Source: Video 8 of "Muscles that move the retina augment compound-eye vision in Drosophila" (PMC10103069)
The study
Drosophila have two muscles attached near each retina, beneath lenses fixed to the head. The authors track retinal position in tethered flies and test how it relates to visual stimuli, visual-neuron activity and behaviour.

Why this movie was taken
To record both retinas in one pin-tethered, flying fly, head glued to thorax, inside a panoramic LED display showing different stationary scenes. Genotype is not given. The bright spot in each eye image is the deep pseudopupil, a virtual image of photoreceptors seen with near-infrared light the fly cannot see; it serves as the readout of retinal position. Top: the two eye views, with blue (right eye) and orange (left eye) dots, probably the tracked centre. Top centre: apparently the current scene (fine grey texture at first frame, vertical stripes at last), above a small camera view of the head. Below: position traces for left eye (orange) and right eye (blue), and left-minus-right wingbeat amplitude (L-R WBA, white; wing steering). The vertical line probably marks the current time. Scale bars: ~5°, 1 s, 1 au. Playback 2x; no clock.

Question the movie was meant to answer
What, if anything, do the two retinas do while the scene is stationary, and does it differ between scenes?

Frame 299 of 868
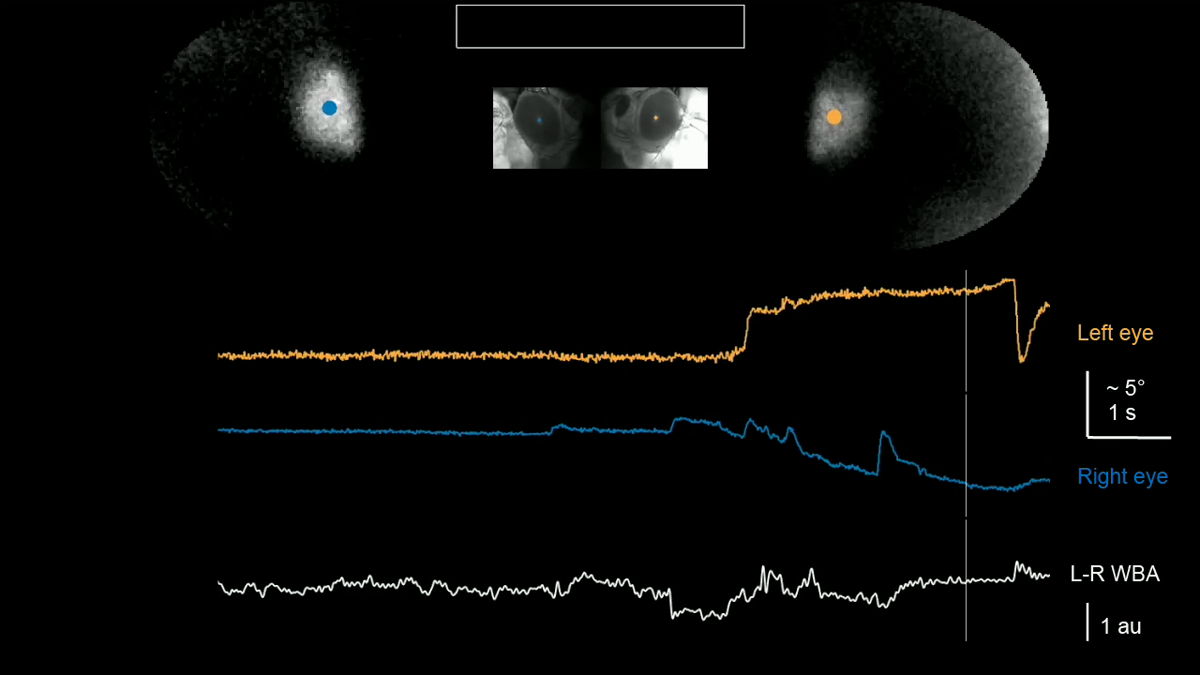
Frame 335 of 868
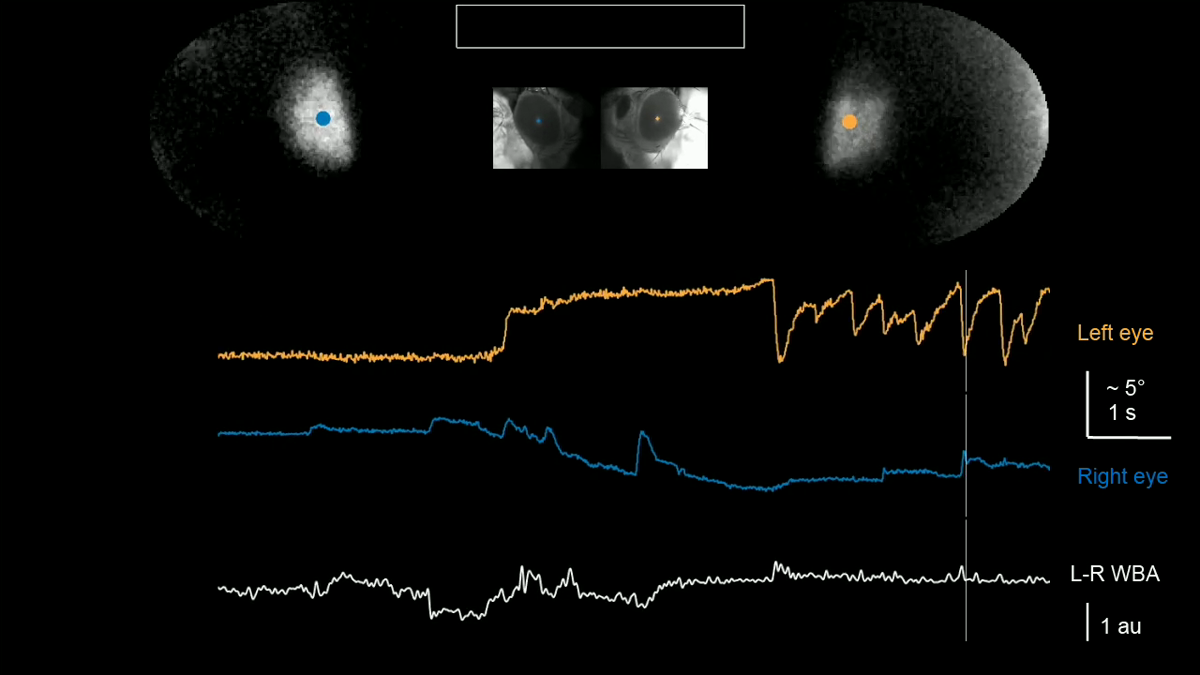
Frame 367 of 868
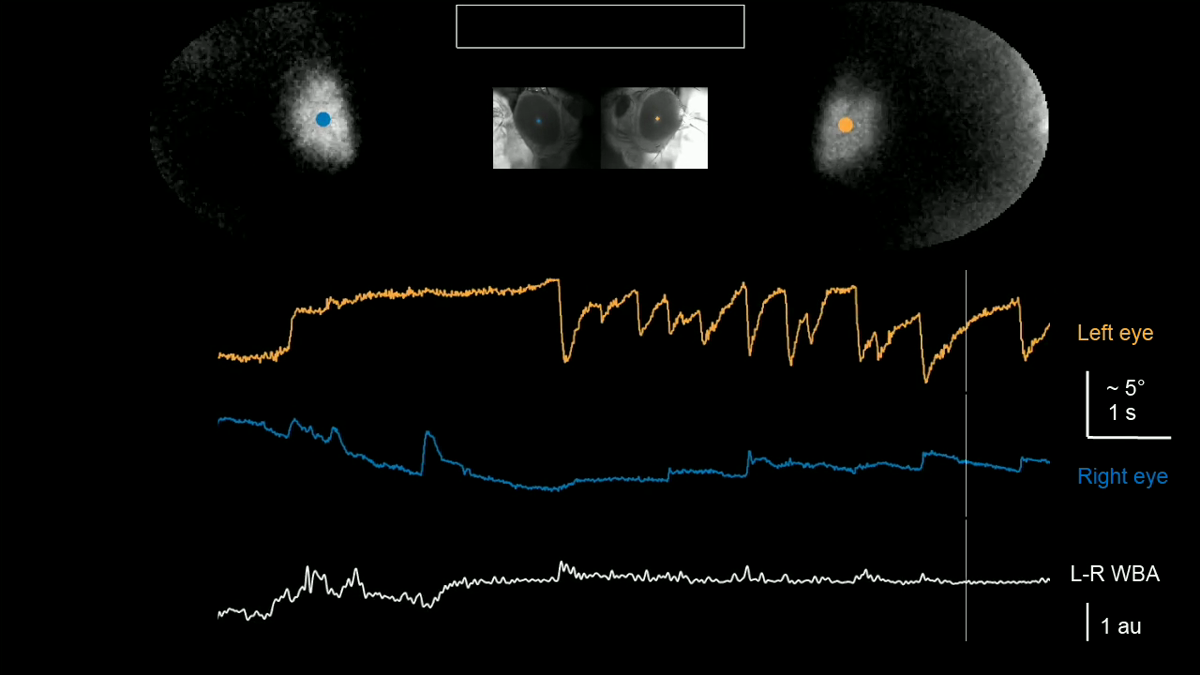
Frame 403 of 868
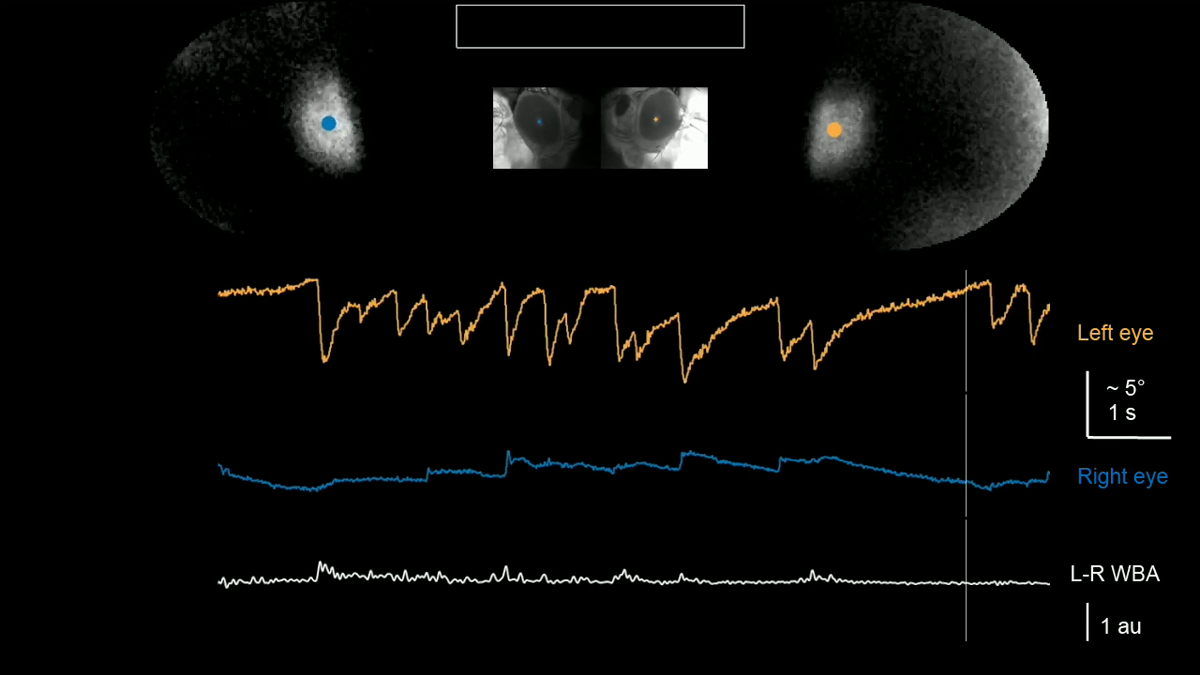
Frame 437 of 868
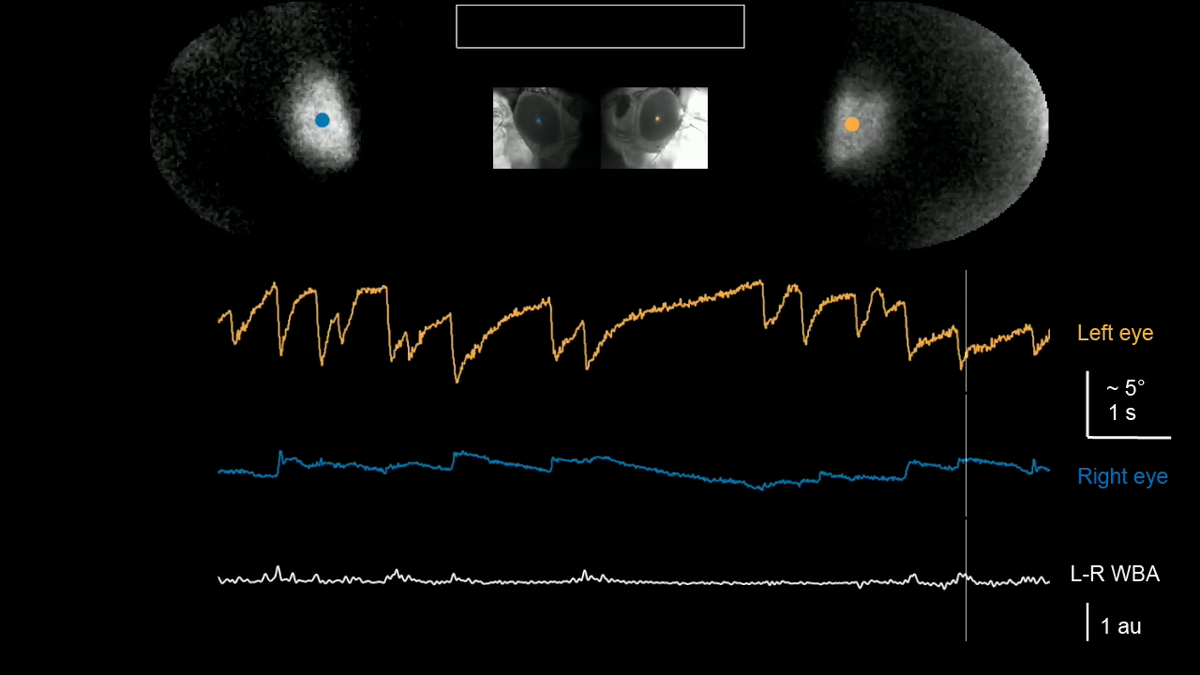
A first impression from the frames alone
Both retinas sink in darkness and only partly regain height, along an axis the traces omit. Seen: after the scene goes dark, both pseudopupils descend over several seconds by about 8-9° on the trace scale and stay low through the sawtooth. The left regains several degrees before any light returns. Both remain below their texture level at the end. The sink is at least as large as the plotted horizontal excursions, and the eye outlines do not move. Established: each retina has two muscles, so two axes are possible. Inference: vertical posture may be a tonic set-point controlled by light or contrast, separate from the horizontal jumps. Loss of photomechanical contraction could contribute, but it would hardly explain seconds of sinking or recovery in the dark.

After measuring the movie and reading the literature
Both fly retinas slide down in the dark
In one flying fly, during the only dark period filmed, both retinas slid about ten degrees downward over several seconds and came most but not all of the way back after a striped scene appeared; the paper already reports and plots drift in darkness, and whether darkness caused this slide is untested.

What is missing comes first: no opened movie contains a second dark epoch (0 of 4), and no recording in darkness with silenced muscles or blind photoreceptors is available. Cause and mechanism are therefore untested.

A fly cannot move its eyes in its head, but two small muscles can slide each retina under its lenses. The movie's traces show only sideways movement. Tracking the bright pseudopupils in two dimensions shows that in this one fly, in its one dark epoch, 2 of 2 retinas moved down by 9.5-10° with time constants of about 3-5 s, and were still 1.6-3° low at the end. The first reader's description holds. The sink matches or exceeds the sideways range in darkness (6-9°).

It is not head motion: in the live head view the cuticle moves at most 0.06 px while the pseudopupil moves about 2.7 px. A brightness centroid agrees with the painted dots.

Several measurements weaken a simple 'darkness lowers the retina' account. The right retina begins down 0.6-0.8 s before the scene label turns dark, and the legs or mouthparts then move strongly. The left retina regains about 4.5° while still dark, the right only about 1°. At stripe onset both jump up by roughly 1.3-2.2° within 0.2 s, but the left then sinks about 2° again in stripes and much of the remaining recovery waits for a joint jump about 13 s later. Vertical and horizontal positions are correlated in darkness (0.50 and -0.33). Vertical wander of up to 12 px also occurs in lit scenes, against 30 px here.

The best explanation is muscular drift when structured vision is lost, about 60% likely. A change of behavioural state is the main rival. Photomechanical relaxation is usually fast and local and would not explain recovery in the dark. A light-controlled vertical set-point is possible but not shown.

The paper is already close. It says that in darkness the x-y position 'drifted extensively', and Fig. 4a plots x-y paths in which both retinas start high and end lower, by my reading; this may be the same fly. Extended Data Fig. 8 could not be opened within the budget, only its text. Blowfly work, known to me through a review, links eye-muscle firing and pseudopupil movement to light, and slow dark drifts are known in honeybees. What is left as new is small: the vertical time course and shared downward direction in one fly. The authors' five 30 s presentations of four scenes could test direction without new experiments.

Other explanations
1. Behavioural-state change (leg/mouthpart movement, altered flight) near the scene change: about 0.22. For: sink starts before the label change; strong motion below the left eye at 265-275; wingbeat trace noise falls from 1.17 (texture) to 0.65-0.85 in most of the dark and returns to 1.14 at 800-867 when the retinas are highest again. Against: noise stays low (0.62-0.82) in stripes at 639-800 although the retinas are 4-6° higher, and a vertical jump falls exactly at stripe onset.
2. Random wander unrelated to scene: about 0.12. For: one episode; vertical wander in stripes and in Video 6. Against: two to three times larger than in Videos 5-7, and both eyes agree in direction.
3. Photomechanical relaxation of photoreceptors: about 0.04 as main cause; about 0.3 as contributor to the fast jump at stripe onset. For: both eyes, <0.2 s. Against as main cause: published contractions are fast and local and whole-retina drifts 10-100 times slower; left recovery in the dark. The jump could also be a reflex or a short cut between trials.
4. Head or camera motion, tracker error or display scaling: about 0.02. Cuticle still to 2% of the shift; dots and centroid agree. The degree value still assumes equal vertical and horizontal scaling.

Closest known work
Nearest: PMC10103069 (opened, source): same fly preparation, drift in darkness reported and x-y path plotted. Left as new: only the vertical time course, size and both-eyes-down direction in one fly, with partial return.
PMC4126468 (opened, review): blowfly eye-muscle firing changes with sudden light changes, pseudopupil movements correlate with light intensity (Hengstenberg), and it cites Patterson 1973 on effects of light and dark adaptation; it also says no rhabdomere movement was recorded under steady light. Differs: larger flies, one muscle, no two-axis binocular sink. The Patterson originals were not readable here.
PMC8894348 (opened): honeybee pseudopupil drifts slowly in darkness, ascribed to muscle; no light-to-dark step and no common vertical direction.
PMC8944591 (opened): photomechanical microsaccades; fast and local.
Searches 25-27, 31-33 and 38 found nothing closer.

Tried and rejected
Head or camera motion (cuticle registration). Painted-dot error (independent centroid agrees). Static thumbnail (it is live). Flight stop as a full explanation (wingbeat noise does not consistently follow vertical position; wingbeat itself is not visible, so not excluded). Repeats in Videos 5, 6, 7, 9: no dark scene change. Large eye outline as motion control: appears to be a fixed mask. Could not be decided: same fly as Fig. 4a; label lag; cuts between trials.

